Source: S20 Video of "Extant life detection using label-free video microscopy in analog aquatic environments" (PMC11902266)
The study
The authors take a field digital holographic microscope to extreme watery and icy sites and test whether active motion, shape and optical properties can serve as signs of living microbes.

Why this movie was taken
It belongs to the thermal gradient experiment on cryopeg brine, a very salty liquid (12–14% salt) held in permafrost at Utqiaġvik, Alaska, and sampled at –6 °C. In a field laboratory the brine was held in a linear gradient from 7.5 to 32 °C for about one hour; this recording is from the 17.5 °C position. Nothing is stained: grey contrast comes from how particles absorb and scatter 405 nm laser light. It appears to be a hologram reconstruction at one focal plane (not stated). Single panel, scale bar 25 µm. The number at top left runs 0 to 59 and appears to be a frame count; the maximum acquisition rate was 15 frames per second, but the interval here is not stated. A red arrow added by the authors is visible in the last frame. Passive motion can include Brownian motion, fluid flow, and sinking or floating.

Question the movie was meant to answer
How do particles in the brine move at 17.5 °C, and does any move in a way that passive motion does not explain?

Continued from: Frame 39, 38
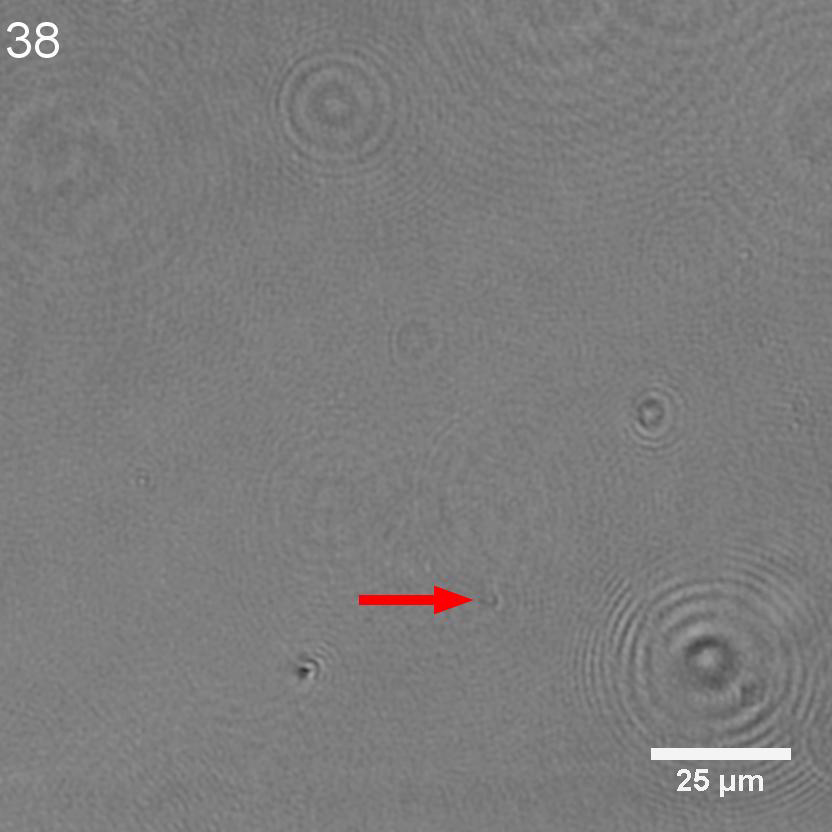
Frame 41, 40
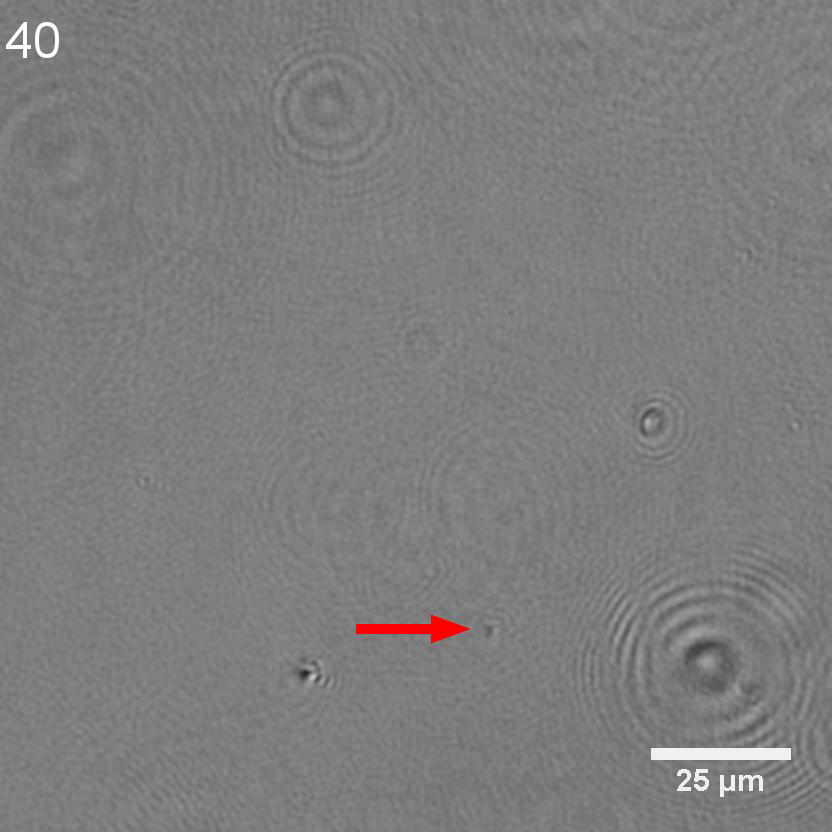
The swimming cell continues the return leg that began after count 36. Its small scattering body, just ahead of the authors' arrow, keeps the same general heading, covering about 2.5 µm and then 3 µm, with its flagellar motor probably still turning in the sense it took at the third turn-back.

This stretch alone is weaker evidence for swimming than the run before it, because it goes with the drift: the mid-field particle moves nearly 2 µm in a similar direction, the large-ring one about 0.5 µm, and the compact one less. Drift of that size would still leave most of the cell's displacement unexplained. The steps are shorter than the 4–5 µm of the run against the drift, much as on the earlier with-drift leg, so the cell may be slower in this direction or tilted in depth.

The body is at its darkest and most compact at count 39 and still distinct at count 40, so the cell is probably near focus and the path does not rest on the arrow alone.

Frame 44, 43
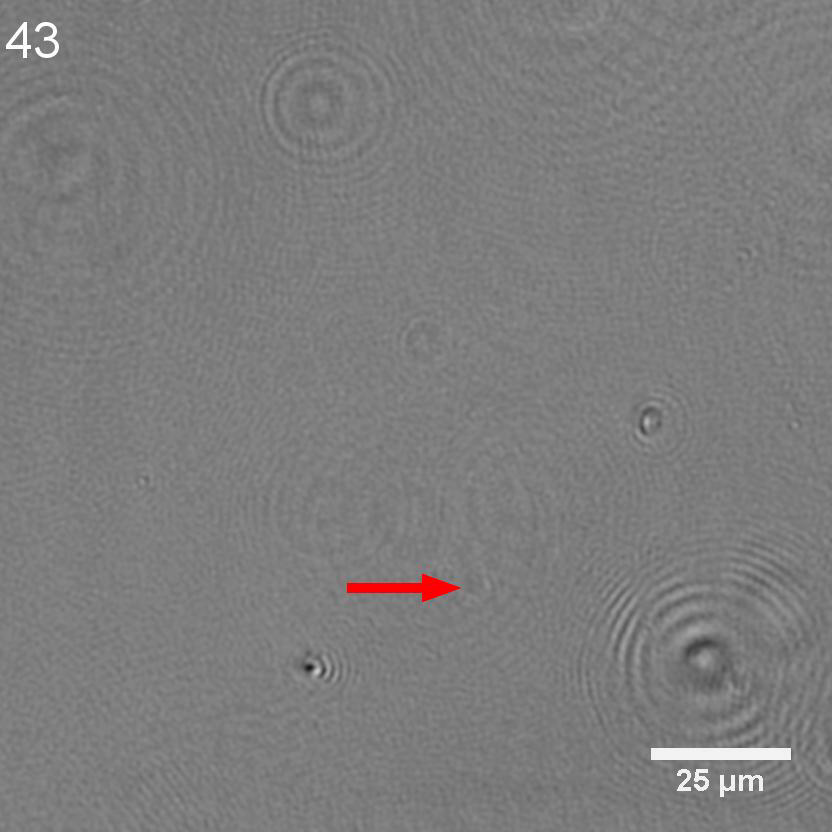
The swimming cell halts briefly and then turns back a fourth time. Its body moves less than about 0.5 µm at count 41, then reverses the return leg's heading and advances about 4 µm and then roughly 5 µm in the next two counts. The compact particle shifts only about 1 µm on a somewhat different heading, and the mid-field and large-ring ones less, so drift explains little of the new run, which goes against the longer-term drift.

A polar motor switching rotation again is the likely cause. The halt fits a switch partway through the count, with forward and backward travel cancelling, or a brief motor stop before the reversal; the flagellum is not visible, so these cannot be separated. Stops in motor rotation are known in *Pseudomonas putida* (PMC5711944). The body stays compact and distinct during the halt, which argues against the cell simply swimming away in depth.

This is the best-documented turn, because the body is visible just before, during and after it. As the cell moves off, the body becomes a short curved fringe at count 42 and a fainter mark at count 43, probably as it leaves best focus. Steps lengthen again on the run against the drift, as after the second turn-back.

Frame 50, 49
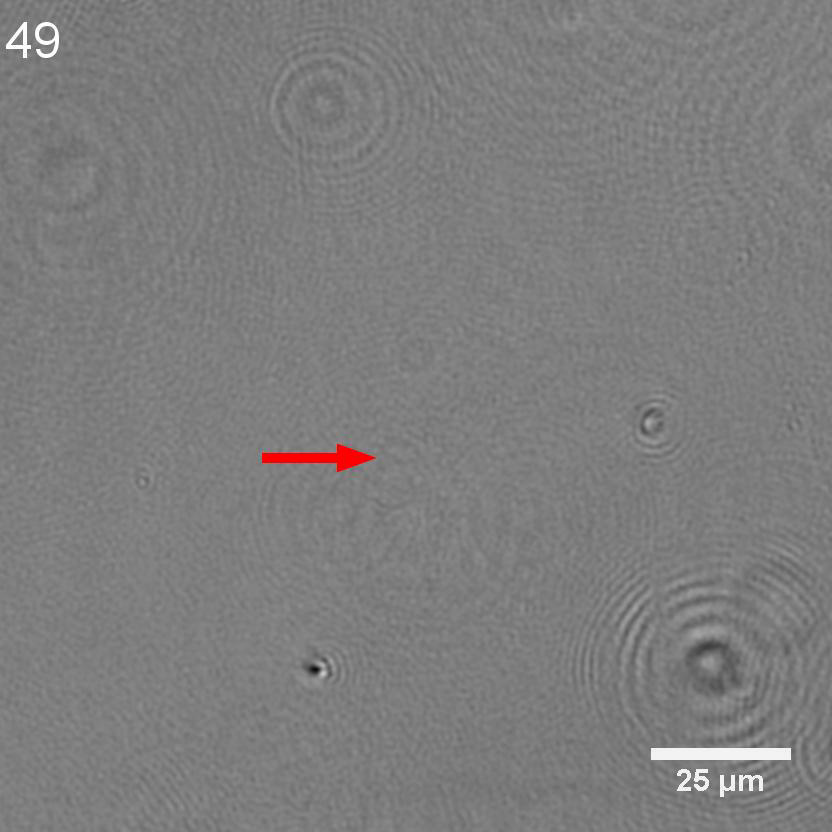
The swimming cell continues the run that began at its fourth turn-back, still moving against the local drift. The authors' arrow covers about 28 µm in six counts on a gently bending path, with no further reversal. The compact and large-ring particles move only about 1 µm and the mid-field one less, roughly the opposite way, so flow and diffusion explain the run poorly. The flagellar motor has probably kept one rotation sense since the turn, longer than in the two runs before it.

The body supports the heading early on: a faint mark at count 44 becomes a small ring-like spot at count 45, just ahead of the arrow. It then fades into the background, with only a faint possible trace at count 47, probably because the cell leaves focus. Steps of about 3.5–4.5 µm suggest steady thrust, but they rest mainly on the authors' tracking from count 46. The final step of about 7 µm could mean acceleration, less tilt in depth or imprecise marking.

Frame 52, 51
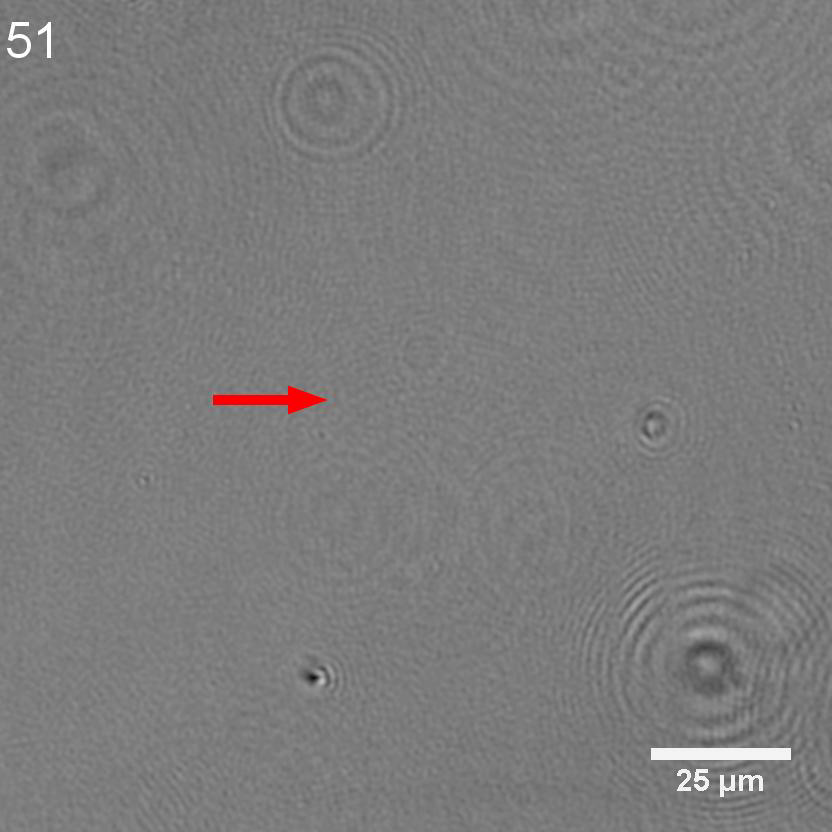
The swimming cell probably continues its long run against the local drift, now at a faster projected pace. The authors' arrow advances about 13 µm in two nearly equal steps of 6.5–7 µm on almost the same heading. The compact particle moves about 1.5 µm, the mid-field and large-ring ones less than 1 µm, and none follows the cell. The flagellar motor may be turning faster, or the cell may be swimming flatter in the imaging plane, so that less of its motion is hidden in depth. At 15 frames per second this would be about 100 µm/s, near its fastest earlier steps.

The faster pace is not secure. The arrow has now made three almost identical displacements since count 48, which fits steady swimming but also a straight line drawn between two marked positions. The body is not convincingly resolved either. A tiny dark spot appears at count 51, but about 6 µm from the arrow tip rather than just ahead of it, so it could be another particle or background. The run therefore still rests on the authors' tracking.

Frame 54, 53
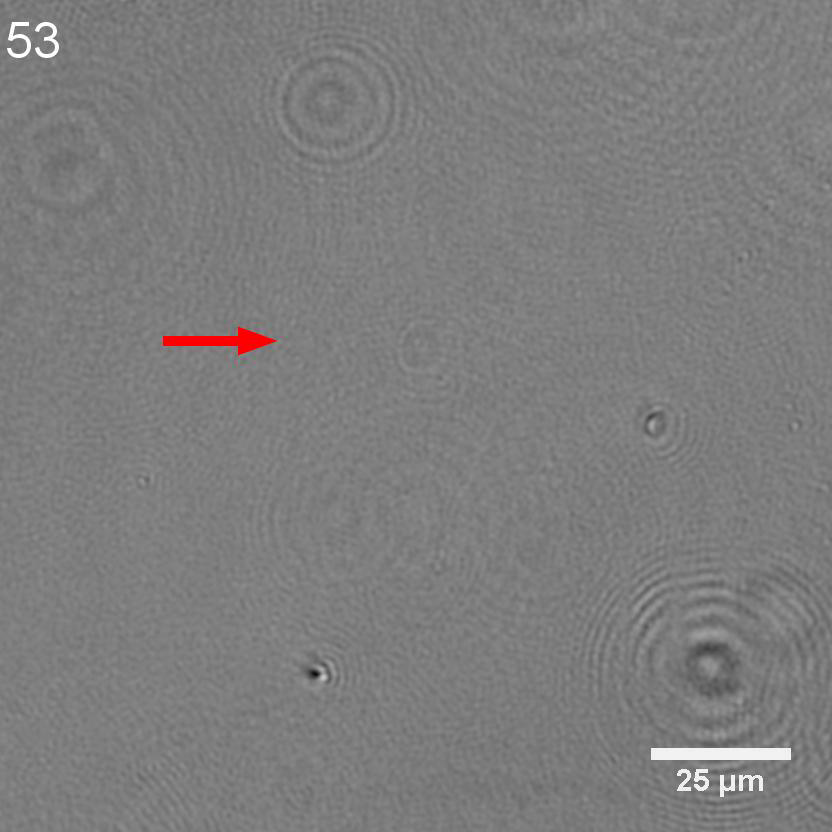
The swimming cell probably continues its long outward run, with no sign of another reversal. The authors' arrow advances about 14 µm in two steps of nearly 7 µm, while the compact, mid-field and large-ring particles each shift less than about 1 µm, with none following its heading. Since the fourth turn-back at count 41 the marked path has covered roughly 63 µm, about as long as the outward run over counts 10–22 and far longer than the three legs between, so the flagellar motor may have kept one rotation sense longer than on those legs. Uneven run lengths are common in run-and-reverse bacteria, where motor switching is partly random, and no stimulus is evident here.

This stretch is weak evidence on its own, because no body can be made out ahead of the tip. The dark spot at count 51 does not recur alongside the arrow, so it gives no support as the cell. The nearly identical steps fit steady thrust, but also an arrow interpolated while the cell was out of focus, so the apparent constant speed should not be read as a measurement.

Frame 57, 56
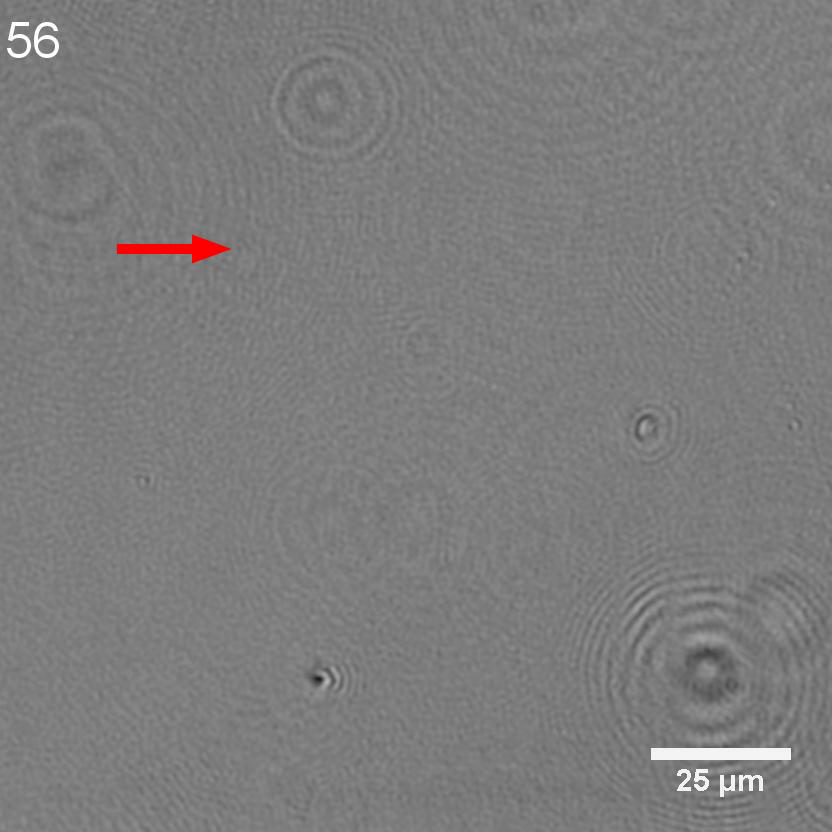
The swimming cell probably keeps running outward without a further reversal, now on a slightly bent course. The authors' arrow advances about 18 µm in three steps, nearly 7 µm and then about 6 µm twice, and its heading swings by roughly 20° after the first. The compact, mid-field and large-ring particles each shift only about 1–2 µm in differing directions, and none follows it, so shared flow is a poor explanation. A bend this small fits rotational diffusion or slightly off-axis thrust better than a flick, which usually turns a cell much more sharply, but imprecise marking would also do it.

The body still cannot be made out ahead of the tip, probably because the cell is swimming out of focus. This leg, now roughly 80 µm, therefore adds little independent evidence. The case for active swimming still rests on the earlier turn-backs, when a scattering body could be followed moving against the drift.

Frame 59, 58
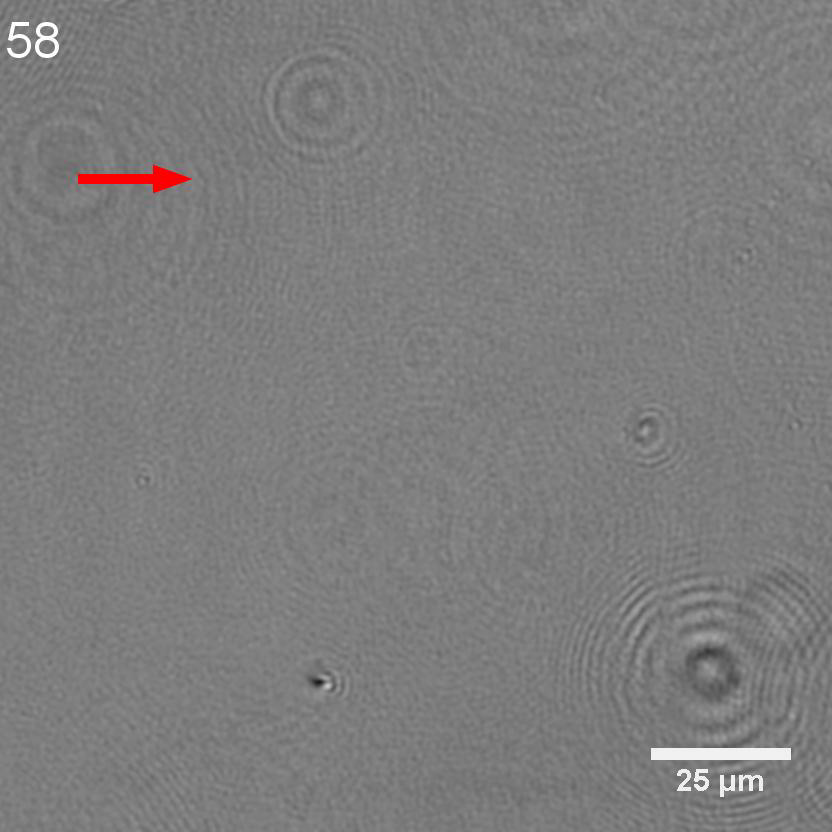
The swimming cell probably keeps running outward without a reversal, which would bring the leg since its fourth turn-back to roughly 95 µm. The authors' arrow advances about 6 µm and then 8–9 µm, bending modestly in the second step. The compact, mid-field and large-ring particles each shift less than about 1 µm. A ring-forming particle nearer the marked path moves only about 1 µm, so local flow does not explain the path unless it differs sharply with depth.

The longer last step would be about 130 µm/s at 15 frames per second, among the fastest steps on this path. Stronger flagellar thrust or a flatter swimming angle could cause it, but the average over both counts, about 7 µm, is close to earlier steps, so uneven marking is as likely.

No body can be separated from the weak fringes near the tip, which may belong to a neighbouring defocused particle. This interval therefore extends the authors' track without independently confirming swimming.

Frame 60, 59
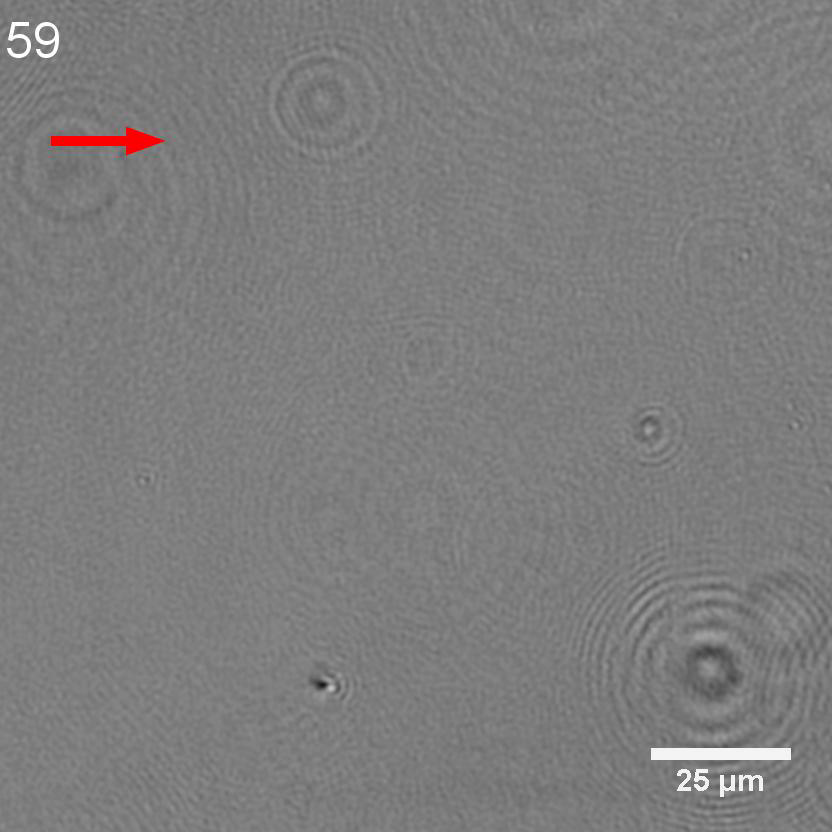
The marked cell probably ends the movie still swimming outward, with no further reversal. The authors' arrow advances about 8 µm, nearly the same displacement as the previous step. Stronger thrust or a flatter swimming angle could explain the faster projected pace, but two matching displacements could also be one interpolated stretch, so a true acceleration is not shown. The compact particle, the mid-field one and the ring-forming neighbour each drift less than about 1 µm, and the large-ring particle hardly moves; none follows the cell. The body is still unresolved, so this final step again rests on the arrow.

Overall, most visible particles behave like passengers of the brine, which does not show whether they are alive. The marked object's repeated turn-backs and runs against the drift, seen when its body was visible, are best explained by powered swimming at 17.5 °C. That would mean at least one cell remained energised well above its native –6 °C. A single track cannot show whether warming helped or stressed it.

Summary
Permafrost brine holds sparse microbes and debris that water motion and diffusion move whether they are alive or dead. A flagellated cell can leave that shared motion only by spending energy. Over counts 0–59, the compact and mid-field particles drifted about 10–12 µm in broadly the same direction and the large-ring particle about 4 µm, so they behaved as passengers.

The object marked by the authors behaved differently. It entered at count 4 against the drift at about 7 µm per count. Its path over counts 9–14 is unclear, because the arrow jumped back 14 µm while the body was hidden by fringes and the scale bar. It then ran outward, bending slightly at 17, and turned back near count 22. It turned again near 31 and ran about 22 µm against the drift to 36, turned back just after 36, halted near 41 and turned back a fourth time. The last leg, from 41 to the end, covered roughly 105 µm. A flagellar motor that switches rotation is the probable cause, although no flagellum is visible. The body could be followed intermittently at counts 4–6, 9, 14–19, 24–34 and 37–45; elsewhere the path rests mainly on the authors' arrow.

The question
The movie answers the question partly. At 17.5 °C most visible particles moved slowly, as flow, settling and Brownian motion would predict; that does not show they are dead. One marked object moved in a way passive motion does not explain well. The best evidence is counts 24–45, when a small scattering body was visible for much of the time, reversed near 31, between 36 and 37, and at 41 while its neighbours did not, and ran against the drift (31–36 and 41–45). Counts 46–59 extend the track without an independently clear body. Neighbours may lie at other depths, speed is uncertain because the frame interval is not stated, and one object cannot show how common motility is or how temperature affects it.

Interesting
1. Run speed may depend on direction. Legs with the drift (22–31, 36–40) averaged about 3.4 µm per count, while legs against it averaged about 4.4 µm (31–36) and 4.2 µm (41–48), with longer marked steps elsewhere. Two swimming modes of a polar flagellum might differ in speed: in *Pseudomonas putida* pushing and pulling are equally fast, but a wrapped mode is about half as fast (PMC5711944). Confidence is low to moderate, because tilt in depth and marking error could contribute. Three-dimensional tracks from the original holograms, corrected for drift, would test this.

2. The cell halted at count 41, with its body still distinct, exactly where it reversed. The motor may have stopped before switching, or a switch within the count may have cancelled forward and backward travel. Confidence is moderate to high for the reversal and low for a true stop. Faster recording, with a flagellar stain, could separate these.

3. Sustained swimming at 17.5 °C, about 23 °C above the native temperature, could mean that this cell's motor and membrane energetics tolerate short warming. Confidence is moderate for movement during the recording and low for tolerance. Tracking many cells from –6 °C through the gradient and back, with killed controls and inhibitors of sodium- or proton-driven motors, would test tolerance and the energy source.

